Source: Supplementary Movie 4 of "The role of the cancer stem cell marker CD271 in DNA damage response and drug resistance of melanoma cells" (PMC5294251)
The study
The authors compare human melanoma cell lines with different levels of the receptor CD271 (NGFR), by overexpression, knock-down or selection for drug resistance, and test its role in gene expression, drug response and migration.

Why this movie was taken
It belongs to a set of four scratch-wound movies (1-4) of A375 and MeWo parental cells, each line stably expressing either GFP-tagged CD271 or GFP alone as control. The caption does not say which line this is; from the file order it is probably MeWo, and whether it is the CD271 or the control line is unsure. A dense layer in a 96-well plate was scratched with a pin tool and imaged in an Incucyte ZOOM (10x). Grey is transmitted light; green is GFP or GFP-tagged CD271. Software overlays: yellow marks the wound area, blue the migration front. Methods state one image every 2 h for 2 days; the printed clock runs from day 0, 0:00 to day 2, 1:00. Scale bar 300 µm; field about 1.43 x 1.97 mm.

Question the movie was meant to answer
Do the cells move into the scratch, and how does the wound width change over two days?

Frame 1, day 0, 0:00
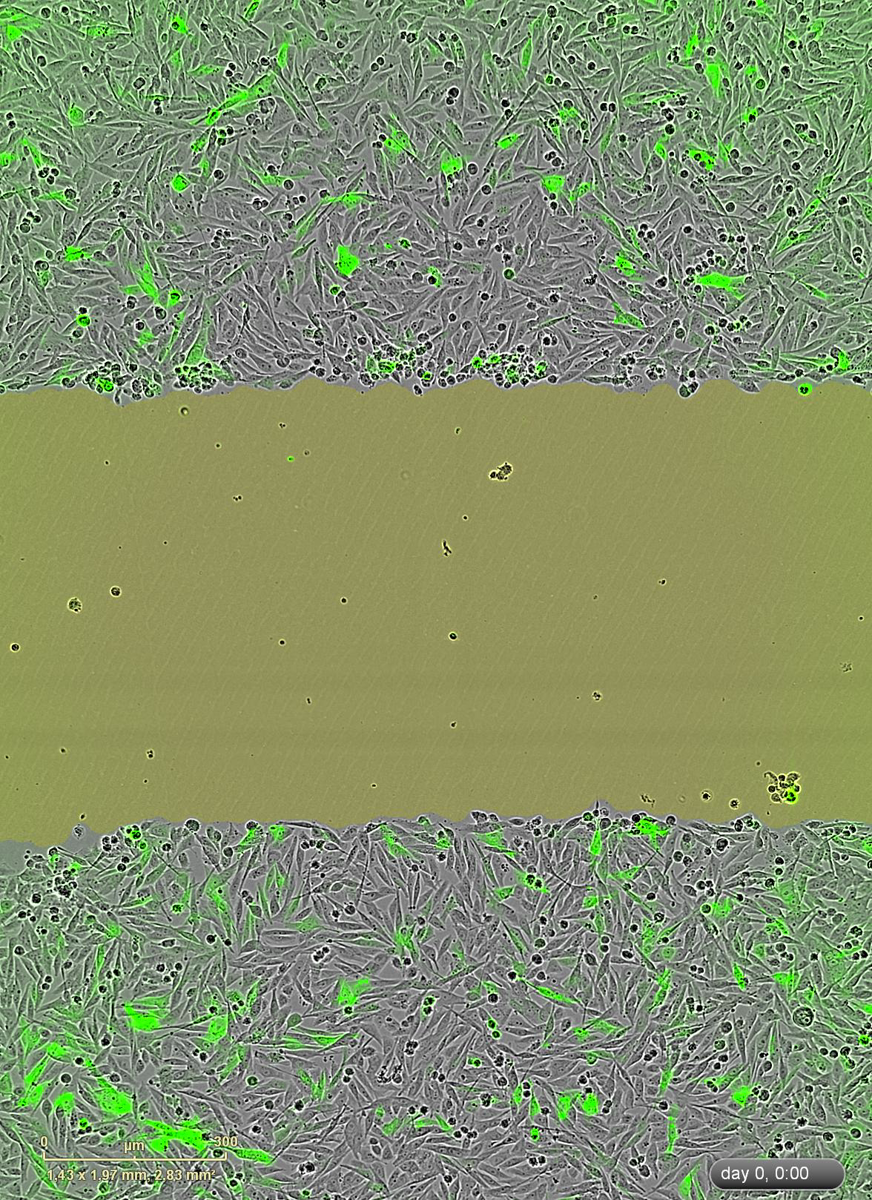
These are human melanoma cells, descended from neural-crest-derived melanocytes, grown into a crowded layer and then scraped with a pin. Cells beside a scratch lose neighbours on one side. In many cell types this releases contact inhibition, and edge cells polarise, push actin-driven lamellipodia over the bare plastic, grip through integrins and pull forward by actomyosin contraction. Melanoma cells usually hold only loose junctions, so they can advance singly rather than as a tight sheet. Division behind the edge can also help fill a gap over two days. The experiment asks how far this closure goes, in a set testing whether CD271, a neurotrophin receptor, alters migration.

At time zero the wound is fresh: two fairly straight margins face each other across roughly 0.7 mm, and only rounded cells, small clumps and fragments, probably scraped loose, lie between them. Spindle-shaped, spread cells pack both sides, while rounded cells gather in clusters along the margins, probably dislodged or injured by the pin, and others dot the layer, where some could be mitotic or dying. No clear front of protrusions has formed yet. GFP or CD271-GFP is bright in only scattered cells, so expression is uneven, and the signal alone cannot tell which construct they carry.

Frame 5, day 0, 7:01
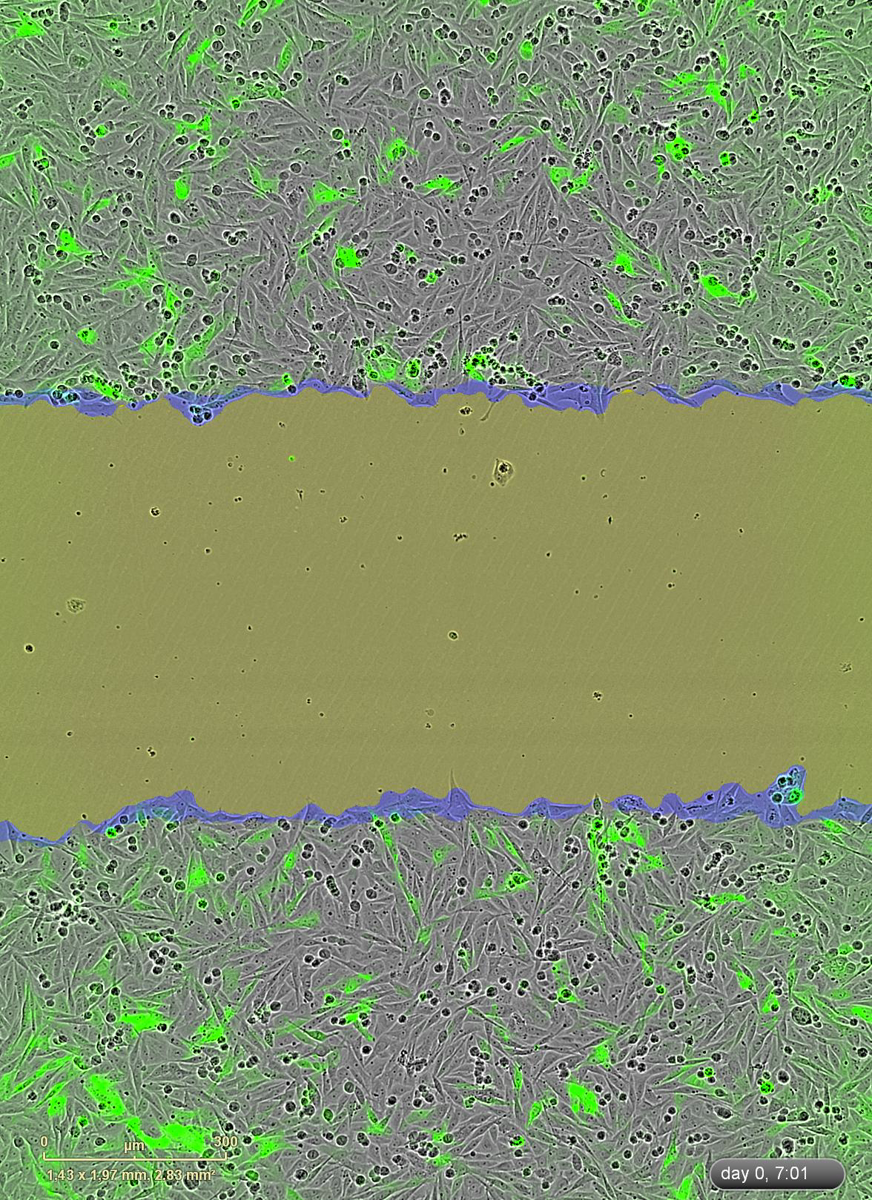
The edge cells have started to migrate: they spread flat onto the bare plastic and carry both margins inward by roughly 30 µm, narrowing the wound from about 0.72 to 0.65 mm. In the first hour a few stretches advance while others hold or draw back slightly; by five to seven hours broad, pointed protrusions line almost the whole edge. That lag fits cells needing time to polarise and build adhesions, probably through Rac-driven actin assembly. The front is scalloped, and cells stay largely in contact with those behind, so little single-cell escape has occurred yet.

On one side the front has reached a clump of loose cells that stayed put, exaggerating the local advance. Another clump in the gap seems to be spreading, so some dislodged cells probably survive. Rounded cells, often paired, have become more common in the layer, suggesting division, though detachment or death is possible. Bright GFP cells shift position but do not obviously lead the front.

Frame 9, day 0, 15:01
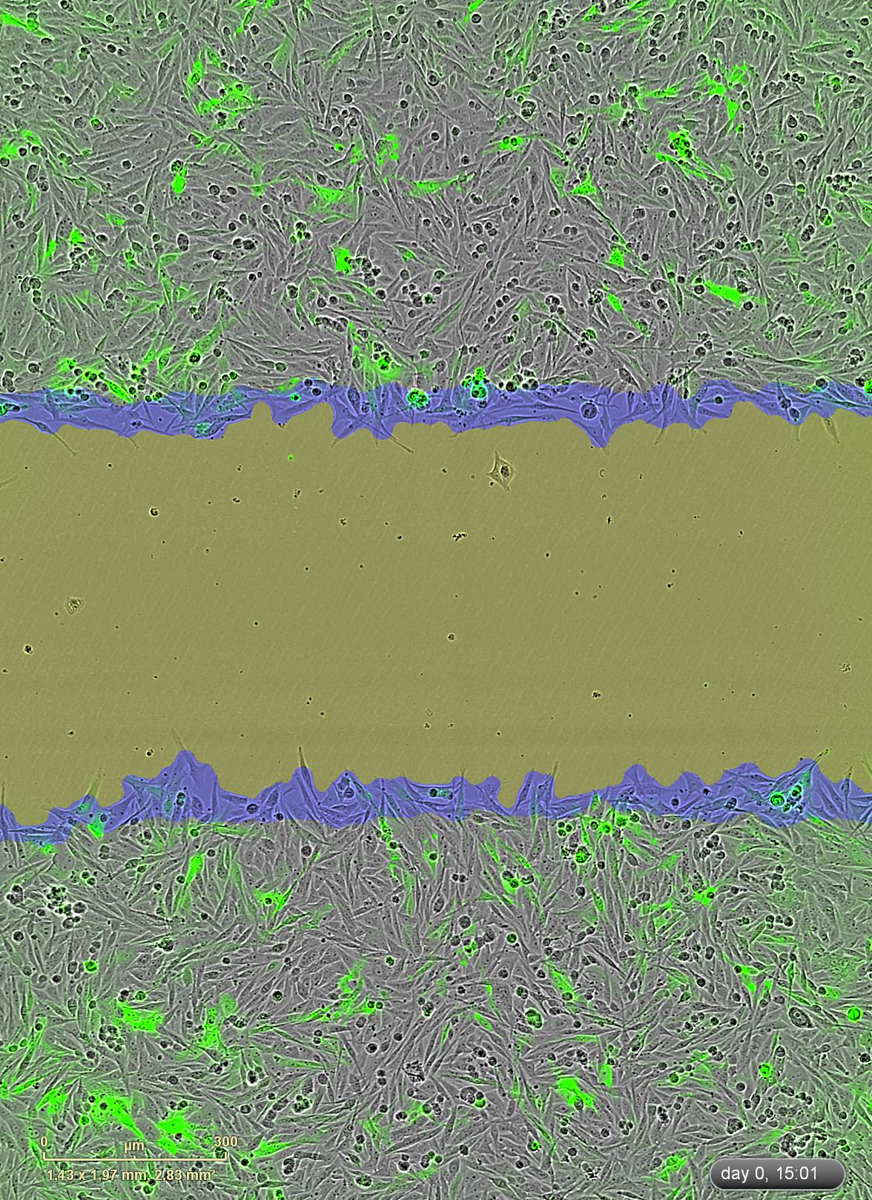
The edge cells keep crawling inward at roughly the earlier pace, about 4 to 5 µm per hour per side, narrowing the wound to roughly 0.58 mm. So the early lag has not given way to a sprint. The cells extend thin processes tens of micrometres past the front, and some persist for hours while the broader cell bodies catch up. One early leading point nearly stalls and its neighbours draw level. Leadership therefore seems to pass between cells, probably as protrusions grip or fail to grip the plastic. Notches between advancing points show uneven, loosely coupled movement, yet almost no cell breaks away.

The clump left in the gap has spread into a flat, several-armed form with at least one rounded cell still on top; it has hardly moved, so it is attached and probably alive. Rounded cells in the layer peak at about 9:01 and then become fewer, along the margins too. Many have probably finished dividing or re-attached and flattened, though some may have floated off. CD271-GFP or GFP cells join the front without consistently leading it.

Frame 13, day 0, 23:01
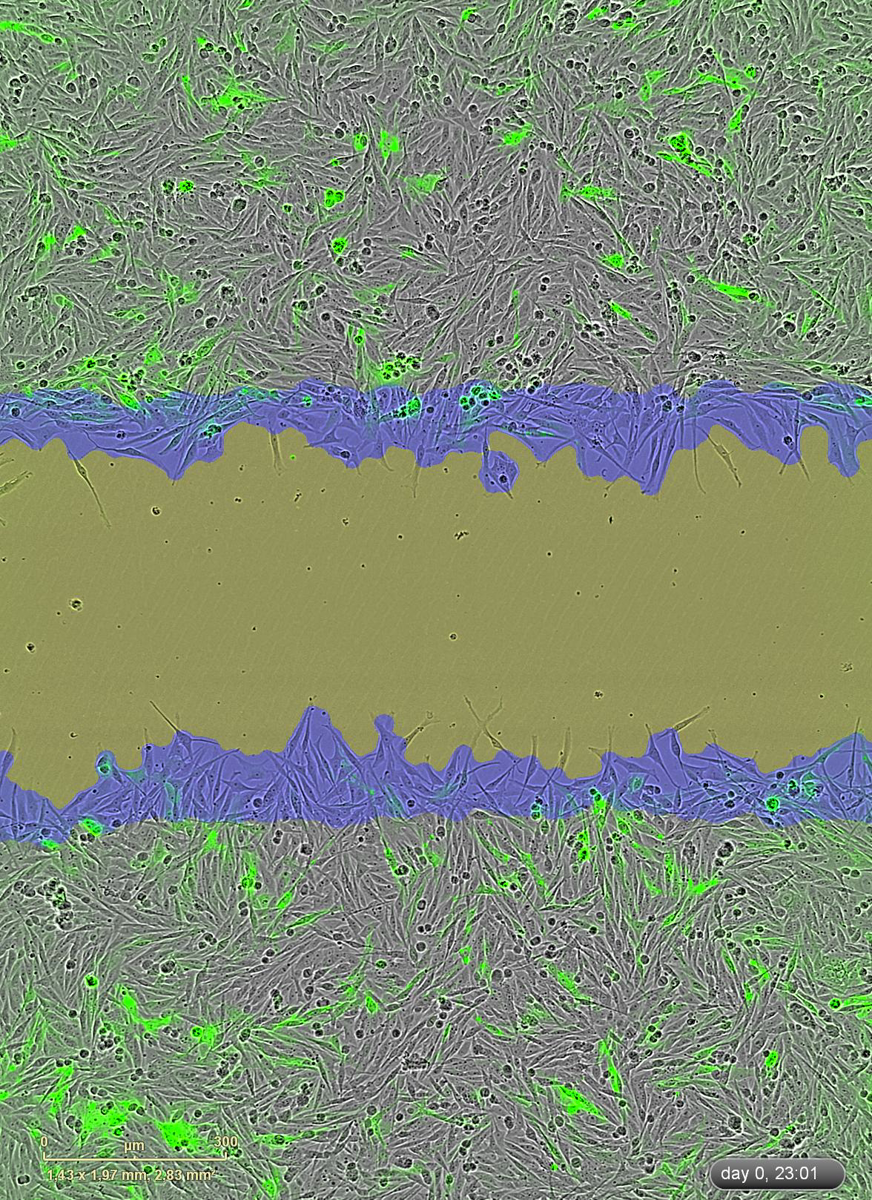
The melanoma cells now close the wound slightly faster: each margin advances about 50 µm in 8 h, or roughly 6 µm per hour, and the gap shrinks to about 0.49 mm. On one margin, a leading group that was ahead slows while its neighbours build a wedge-shaped tongue that gains about 100 µm, more evidence that leadership passes between cells. Behind this tongue, followers stretch toward the gap, probably guided by free space and pulling on their neighbours. Bright reporter-positive cells deep in the layer mostly stay put, so edge cells, not a sliding sheet, drive the advance.

Cohesion is loosening: spindle cells reach far ahead on long, sometimes branched processes, some barely touching the front. The software counts many of these as wound, so it slightly understates invasion.

The small island in the gap multiplies. At 17:01 it is four rounded bodies, and by 19:01 it has flattened into cells divided by a clear border, which fits mitosis, probably of more than one cell, although rounded cells already sat there before. A process from the nearby margin touches the island at 21:01, and the front reaches it by 23:01.

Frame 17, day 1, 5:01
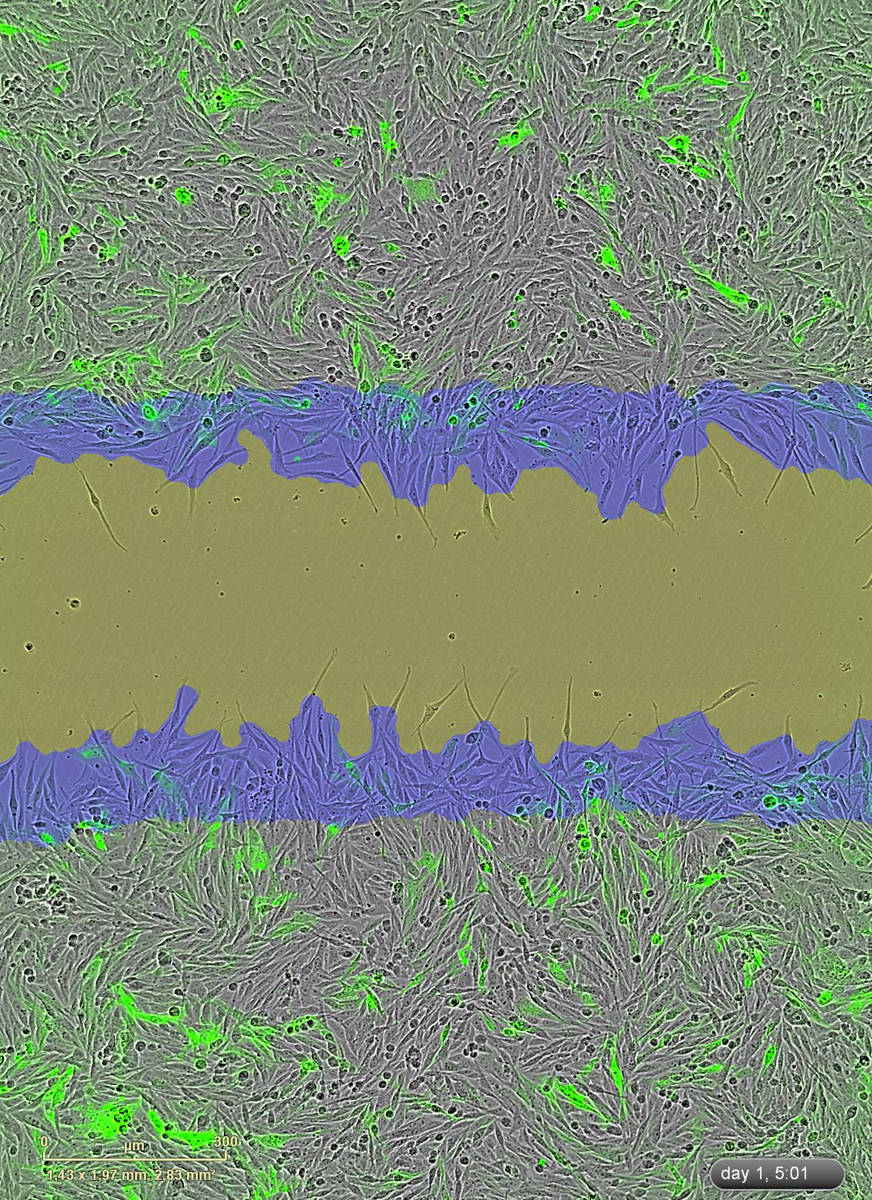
The edge cells keep closing the wound, now at about 5 µm per hour per side, so the gap falls from 0.49 to roughly 0.42 mm and the earlier slight speed-up has not lasted. The wedge-shaped tongue nearly stalls for several hours and then sends a long thin process ahead, while a neighbouring group pushes out a new narrow finger and cells fill the deep notch beside it. Part of that late filling may be the software newly counting cells already there.

One spindle cell now breaks free of its margin: at day 1, 0:00 and 1:00 bare plastic surrounds it on all sides, so its neighbour contacts and rear grip have let go. By 5:01 it has moved about 90 µm, some 50 µm of it straight inward, roughly twice the pace of the front, and a process from behind has touched it again. Another spindle cell on the opposite margin advances about 50 µm while still tethered, and a crossed pair mainly reshapes its arms. Free or partly free cells can therefore outrun the layer.

The front has absorbed the island, where more cells round up and then flatten into a small group. Clusters of rounded, reporter-positive cells at one margin thin out, through spreading or detachment. The nearest opposing tips remain about 0.2 mm apart.

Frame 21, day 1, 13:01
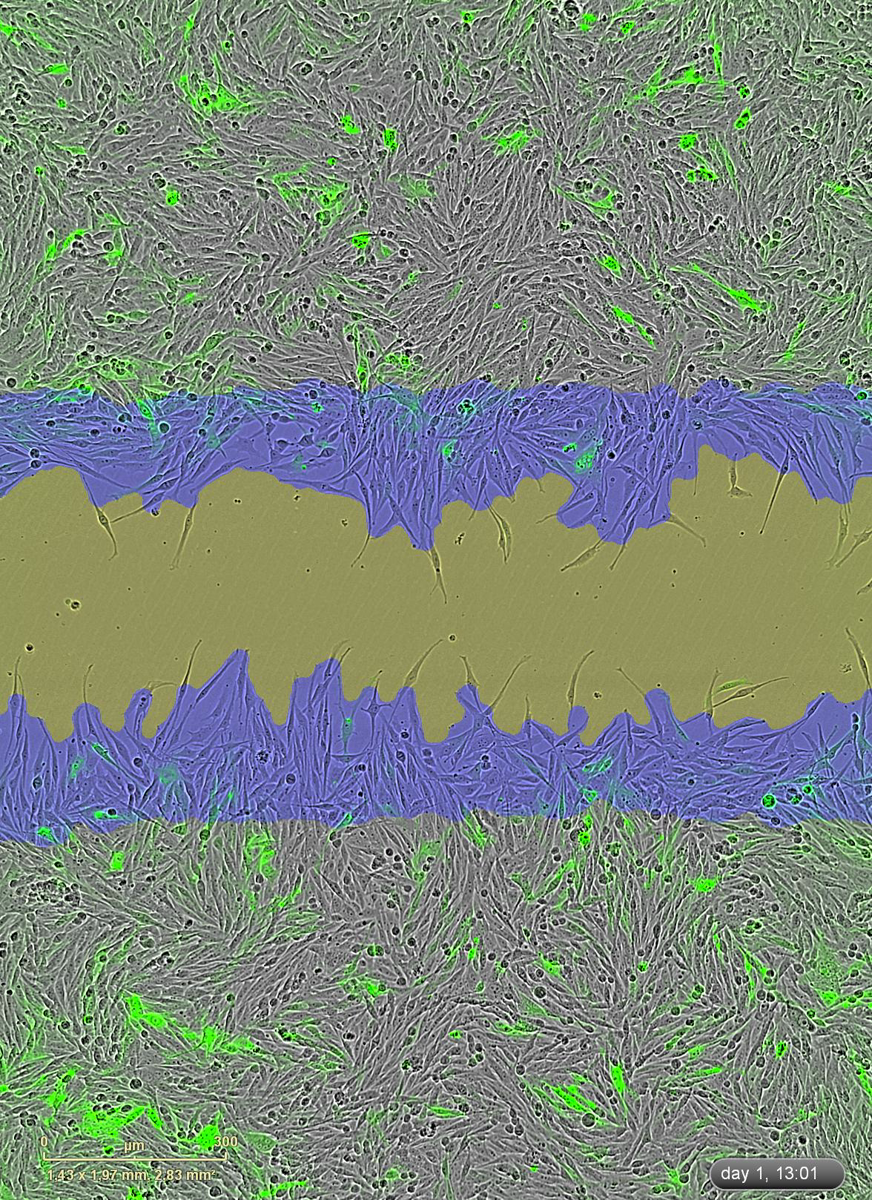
The melanoma cells keep closing the wound at about 5 µm per hour per side, taking the gap from roughly 0.42 to 0.34 mm. On one margin, a narrow group pulls ahead of the old tongue. Its foremost tip gains about 90 µm, fastest in the first two hours, then forks while its cell body follows. That suggests extension, gripping and contraction, probably through actin and integrins. This tip now lies only about 60 µm from an opposing process, without contact.

Other scouts gain less: one spindle cell moves only about 20 µm before the front and a neighbour's side process reach it, and another turns along the gap. Free space therefore does not guarantee fast, directed movement. A reporter-positive cell behind the opposite front advances some 60 to 70 µm as a notch fills, then stalls, so marked cells can follow without leading. A new wedge there partly reflects software bridging bare plastic between processes.

Division is also adding cells close to the edge: two cells just behind one front are rounded at 9:01 to 11:01 with a dark bar across the middle, as expected for chromosomes lined up in mitosis, and by 13:01 only spread cells lie there.

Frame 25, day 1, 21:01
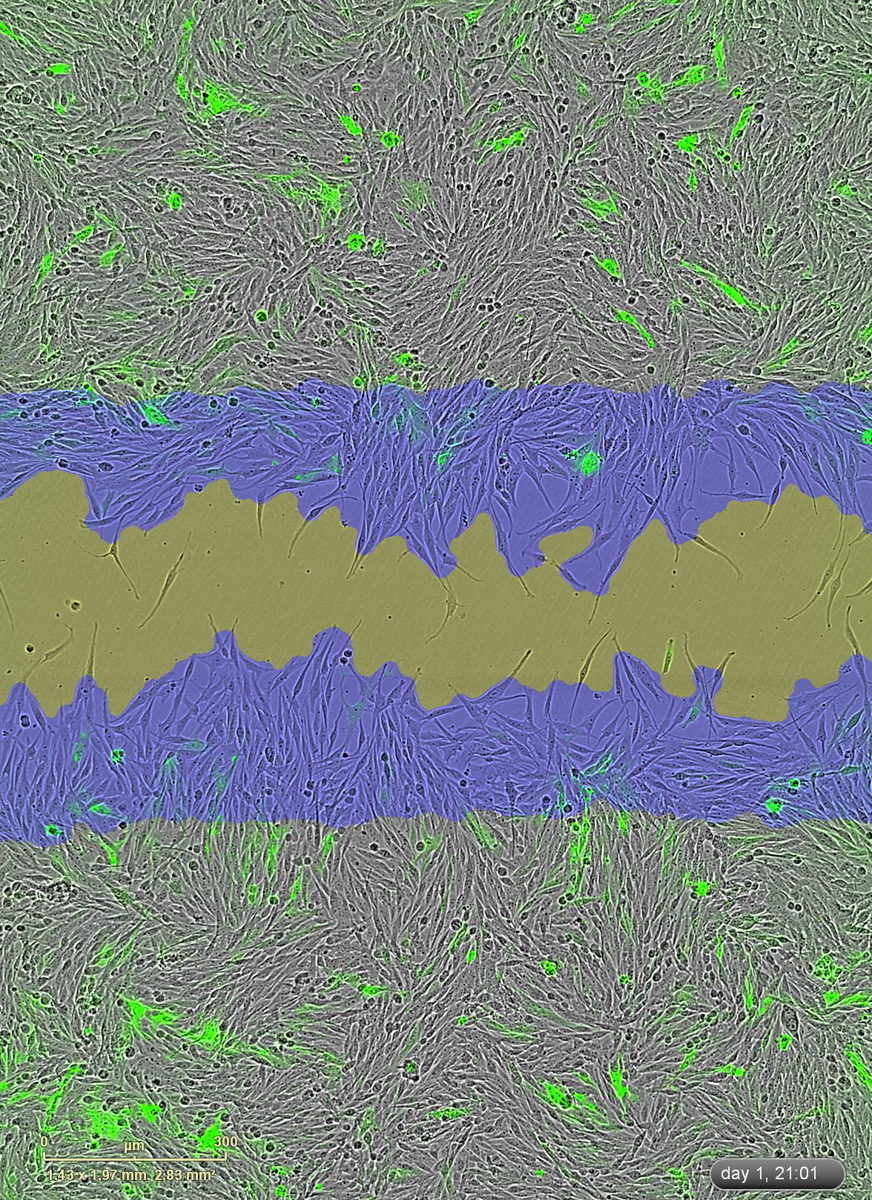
The melanoma cells narrow the wound from about 0.34 to 0.25 mm, roughly 5 to 6 µm per hour per side, although the software inflates this a little by enclosing bare plastic between processes. Division now adds cells at the front itself. Just behind one margin, a spread reporter-positive cell at 17:01 has become a tight pair of rounded daughters by 19:01, and two reporter-positive cells lie flat there by 21:01. One spindle cell ahead of a tongue flattens into a many-armed shape by 17:01 and two slender cells lie there by 19:01, probably another division. Rounding need not end in two cells: a larger bright cell behind that tongue rounds up at 15:01, stays round at 17:01 and re-spreads by 19:01 apparently as one.

Protrusion remains trial and error. One scout extends about 80 µm across the gap by 19:01, then withdraws most of it within 2 h, and elsewhere a reporter-positive tip pulls back about 30 µm by 15:01, probably because adhesions failed against contractile pull. Another spindle cell now seems to have broken free of its margin. A reporter-positive cell sits just ahead of its front at 21:01, so marked cells can sometimes lead. The nearest clearly opposing tips are only some 30 µm apart, without clear contact.

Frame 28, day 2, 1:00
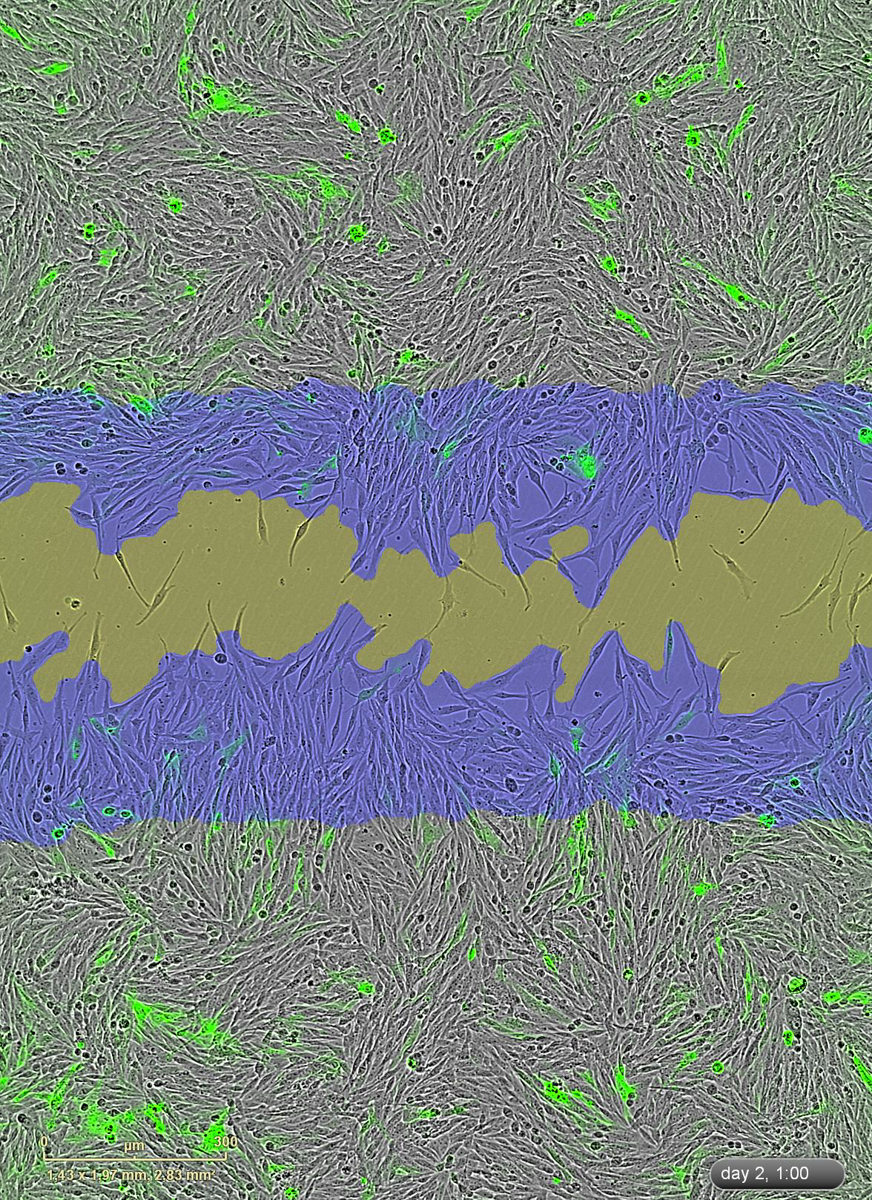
Cells from the two sides of the wound now begin to meet. The many-armed cell in the gap, still joined to its own margin, holds its long process almost still while a process from the opposite margin grows up to it: the tips are about 10 µm apart at 23:01 and touch at 0:00 and 1:00. In neural crest cells, such contact can make cells disassemble their adhesions and turn away (contact inhibition of locomotion, PMC5988567); one hour here is too short to see a clear response.

The layer still advances at about 4 µm per hour per side, narrowing the wound from roughly 0.25 to 0.22 mm, although software bridging between processes exaggerates part of the gain. One cell leaves its margin completely: its rear lets go by 23:01 and its body moves some 50 µm into the gap, suggesting its cell contacts and rear adhesions yielded to contractile pull. A reporter-positive scout extends about 30 µm, mostly in the first 2 h, then nearly stalls. Elsewhere, a group builds a wedge that gains roughly 45 µm. A bright reporter-positive cell behind the front rounds up and appears as two touching bodies at 0:00 and two separate ones at 1:00, very probably a division.

After two days about 70% of the width has closed at a nearly steady pace. Crawling edge cells mainly drive this, with division helping. Because the construct is unknown, this movie alone cannot show what CD271 does.

